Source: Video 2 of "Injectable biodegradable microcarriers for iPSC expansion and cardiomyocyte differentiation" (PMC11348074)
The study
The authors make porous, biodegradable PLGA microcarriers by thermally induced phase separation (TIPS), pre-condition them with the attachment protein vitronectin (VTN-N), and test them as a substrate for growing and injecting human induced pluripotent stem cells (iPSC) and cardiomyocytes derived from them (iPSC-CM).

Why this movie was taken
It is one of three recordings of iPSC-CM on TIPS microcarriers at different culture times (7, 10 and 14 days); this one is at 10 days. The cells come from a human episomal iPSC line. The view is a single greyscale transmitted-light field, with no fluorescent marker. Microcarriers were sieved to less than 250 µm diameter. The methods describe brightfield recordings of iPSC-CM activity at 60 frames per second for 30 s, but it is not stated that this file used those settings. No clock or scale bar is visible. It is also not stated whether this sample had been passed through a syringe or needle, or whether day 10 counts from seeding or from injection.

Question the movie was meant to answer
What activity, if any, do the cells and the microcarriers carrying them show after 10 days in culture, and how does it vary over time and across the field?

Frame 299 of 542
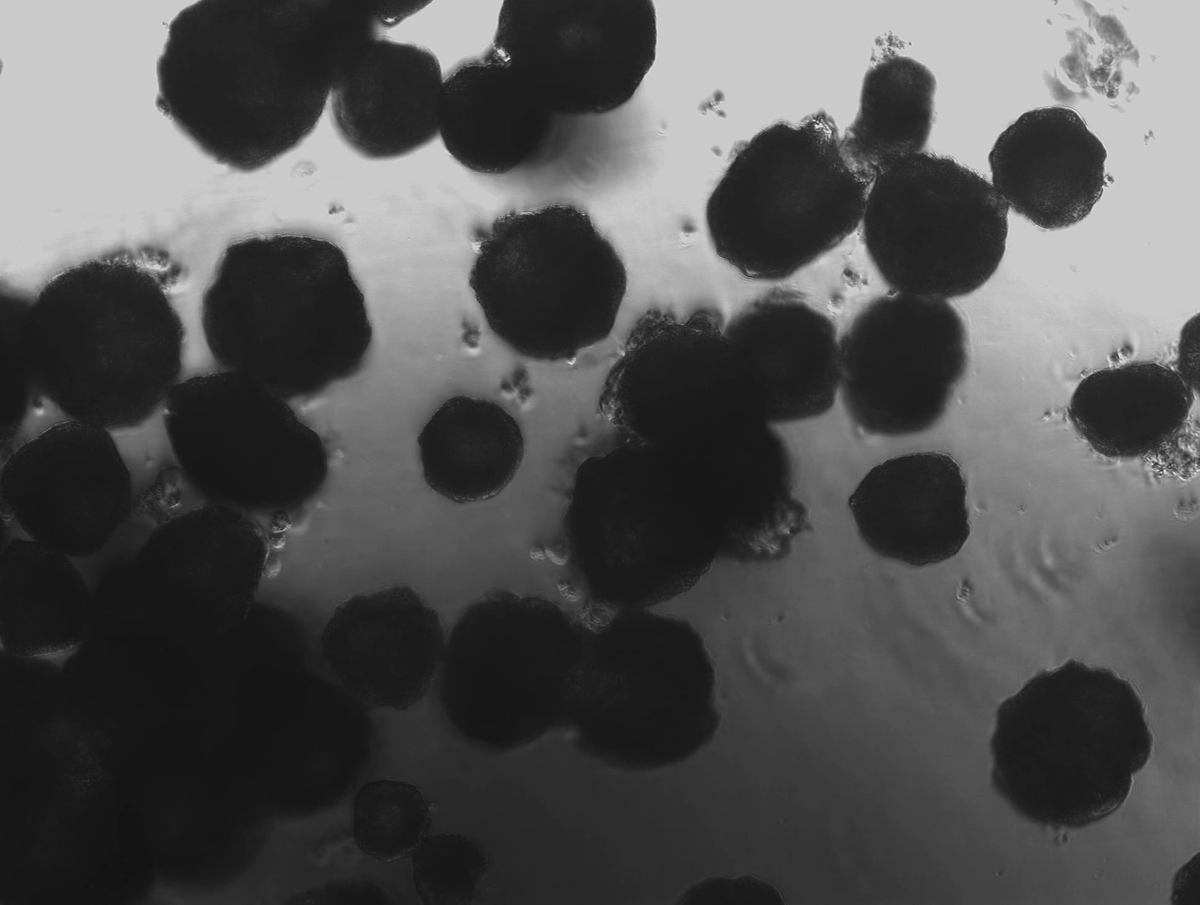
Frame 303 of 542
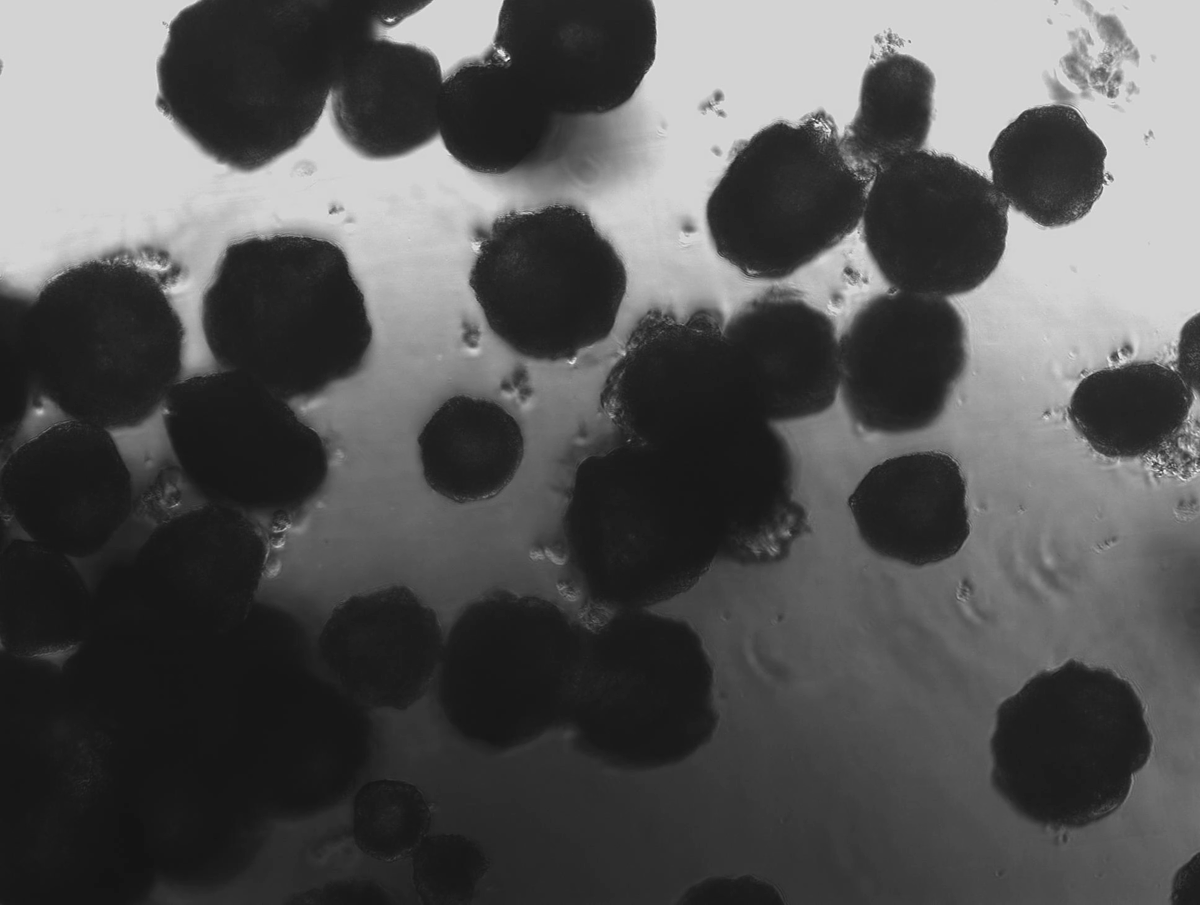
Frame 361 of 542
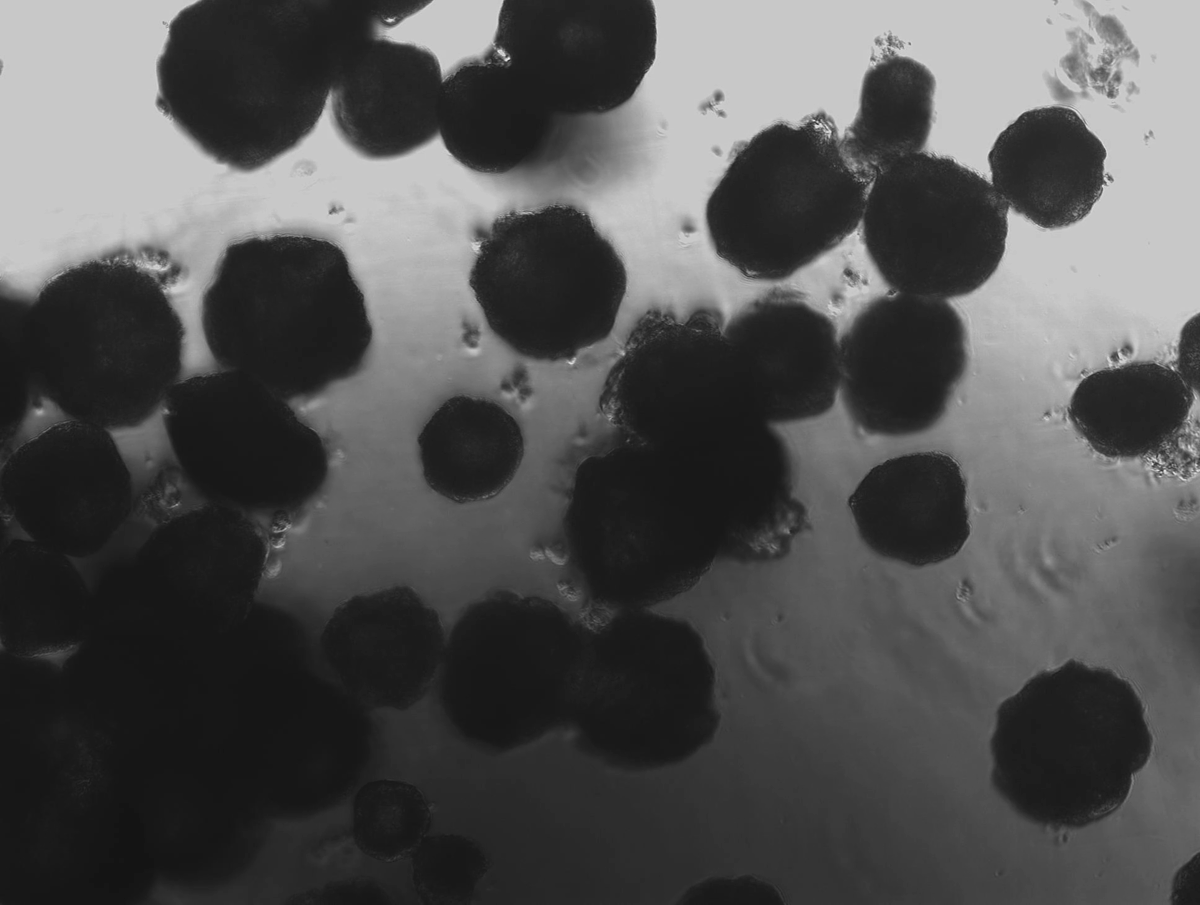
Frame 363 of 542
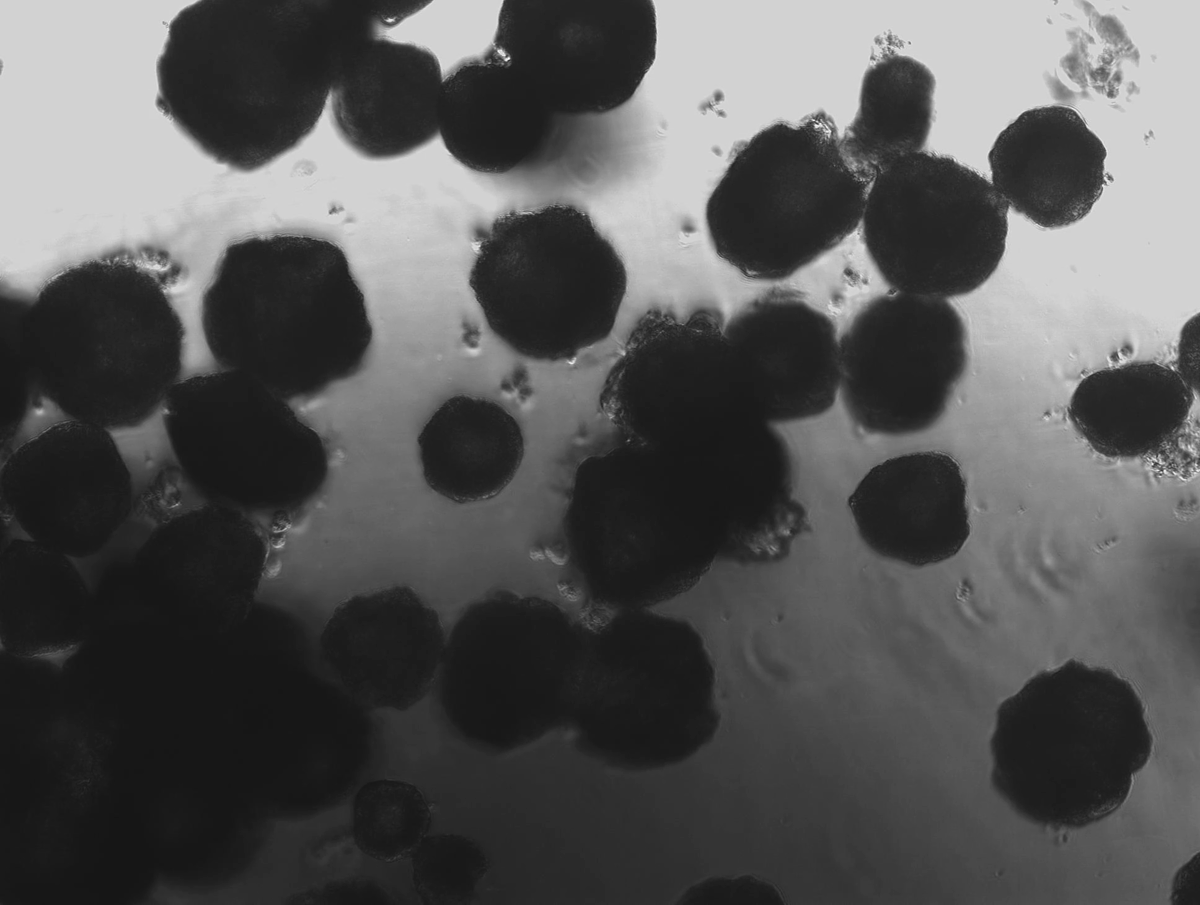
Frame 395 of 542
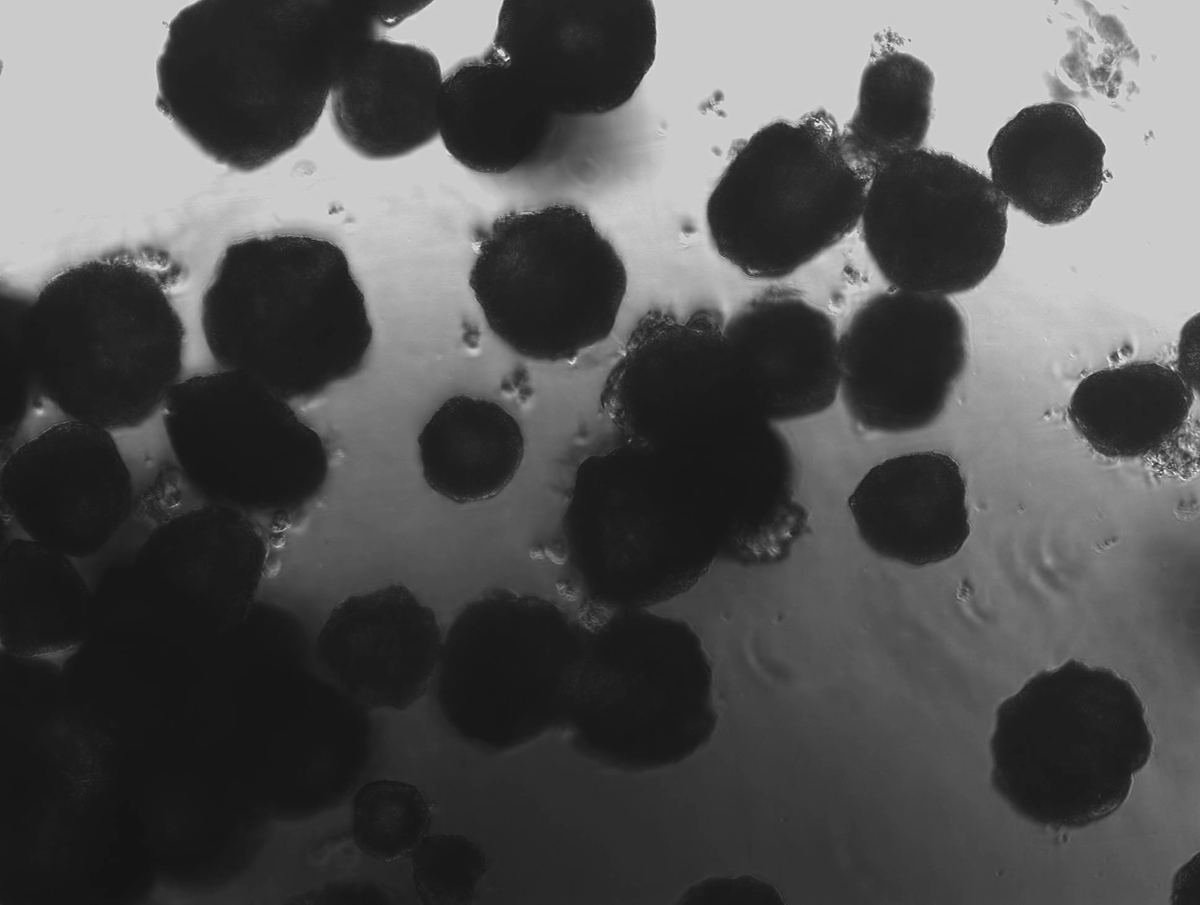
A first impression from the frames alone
Bridge rhythm is almost unchanged whatever the phase at which the main beat pulls on it. Bridge twitches near 246, 322, 392 and 466 are 76, 70 and 74 frames apart. The main beats at 295, 357 and 413 fall at about 0.64, 0.50 and 0.28 of these cycles. Over that span the phase-response curve looks nearly flat, although the same tissue is visibly dragged by each main beat. This suggests mechanical connection without effective electrical coupling, and little mechanical resetting at about 2% of a carrier's diameter. Neighbouring carriers can then share movement without forming one syncytium, which matters for judging integration from motion alone. Only three intervals support it.

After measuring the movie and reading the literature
A local beat not captured by its neighbour
A small patch of heart cells joining two beads kept its own beat although a neighbouring group pulled on it at every beat, but a long pause that the first reading left out means the film does not show that pulling never shifts its timing.

Against the claim first: the bridge rhythm is not steady through the film. One of its 7 cycles lasts 95.5 frames against 73.7 +/- 2.9 for the other six, and it lies just before the window the first reader chose. The decisive tests, calcium or voltage recording and controlled pulls, cannot be run on this movie.

Heart cells on neighbouring carriers can move together because they are one electrical tissue or because one tugs another. Here two timings are clear: a main beat (9 events) and a twitch of the upper-right bridge group (8 events, of which 3 overlap a main beat and are timed by fitting). The twitch is largest in the bridge in 3 of 3 isolated events, but the whole group moves and no region is reliably first. That the pacemaker sits in the bridge is inferred.

The claimed numbers are right: cycles of 76.4, 70.0 and 74.6 frames with main beats at phases 0.66, 0.47 and 0.28. Of 9 main beats, 3 came too early to be informative. Of the other 6, 4 were not followed by a full-size twitch, and the next came 54.3, 35.4, 27.4 and 21.2 frames later. A complete reset would give about 74 each time, so it is excluded in 4 of 4. In the remaining 2 a twitch followed within 1.3-3.2 frames, which may be triggering or chance. In spheroids given depolarising stimuli, late stimuli shorten the cycle. I infer no reliable capture across this one bridge; whether electrical coupling is absent is untested.

The flat response does not hold. In the long cycle the main beat arrived at phase 1.01, as the twitch was due. A full-size hidden twitch is excluded by injected controls, a weak one is not. The coincidence has a 12% chance under circular shifts, and 2 of 3 pulls at that phase caused no delay. An unrelated pause is the likelier cause.

The pull is also smaller than it looks: the carriers either side differ by only 1.1-1.5 px. Published mechanical pacing took about 15 minutes, so little immediate resetting would be ordinary.

Frames are not duplicated and main-beat width is constant. Movie 1 has two groups with separate timing; movie 3 is too short to say. The paper's figures report mean frequency and calcium kinetics, and nothing on coupling between carriers was found. The nearest paper is PMC12900431; what remains new is one dragged bridge at three mid-cycle phases. Verdict: an uncaptured local rhythm is likely; the flat response comes from the chosen window.

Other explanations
For the 95.5-frame cycle:
1. Intrinsic pause or missed impulse, unrelated to the pull: about 60%. For: the main rhythm itself spans 55.7-77.5 frames; a main beat within 4 frames of the due time occurs in 12% of circular shifts, so the coincidence is weak. 2 of 3 main beats arriving at 0.94-1.01 gave no delay. Against: the other six cycles are tight.
2. Delay caused by the pull: about 20%. For: 1 event, pull at phase 1.01, later twitches continue from the delayed one. Against: the same 2 of 3 and the 12%.
3. Weak hidden twitch near 225: about 15%. For: amplitudes below about 0.4 cannot be excluded. Against: it requires a next interval of 21 frames.
4. Frame-rate or splice artefact: about 5%. Against: constant main-beat width. The main interval over the same span is also the longest (77.5), which goes slightly in its favour, but a 17% stretch would not explain 30%.
For the two rhythms:
5. Twitch is passive motion from another carrier in the upper-right group: about 15%. For: the whole group moves and order is unresolved. Against: largest movement in the bridge in 3 of 3. Passive motion from the central cluster is unlikely (0.04-0.34 px there).
6. Weak electrotonic coupling without capture: possible, untested.
7. Bridge modulates the main beat: r = -0.36, n = 6, not supported.

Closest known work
Nearest: PMC12900431 (passages opened): phase-response curves of hiPSC-CM spheroids to optogenetic depolarisation, and parasystole models. Same: two coupled oscillators, timing shift against phase. Differs: electrical stimuli, full phase coverage, late-phase shortening. Left as new: only that one bridge on polymer carriers was dragged at three mid-cycle phases without capture.
PMC5797104 (passages opened): theory of mechanically driven cardiomyocytes, citing about 15 min to pace a cell. Same: mechanical drive below threshold leaves the cell's own rate. Differs: single cells on gel. It makes little beat-by-beat resetting expected.
PMC8313529 (passages opened): hiPSC-CM spheroid pairs synchronise through a shared probe without contact. Differs: compression, synchrony with irregularity and temporary arrest.
PMC9541716 (passages opened): 2-5% stretch and release transiently raise beat rate in murine cultures. Differs: 1-min strain; rate rises.
PMC3123623 (search abstract only): networks joined by fibroblasts synchronise.

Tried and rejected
- Full-size hidden twitch at 225.8: rejected by fit with injected controls.
- Full reset of the bridge by the main beat: rejected in 4 of 4 mid/late beats.
- Link of the long cycle to pull timing: 12% by circular shift, not significant.
- My earlier statement that no other region moves first at a bridge twitch was wrong: order is unresolved.
- Reverse effect on the main beat: r = -0.36, n = 6.
- Duplicate frames: none.
- Phase response in movies 1 and 3: too few beats.
- A slow rhythm in the left carriers is near noise and was not used.
- Two runs ended with errors; the fits were redone in a check.

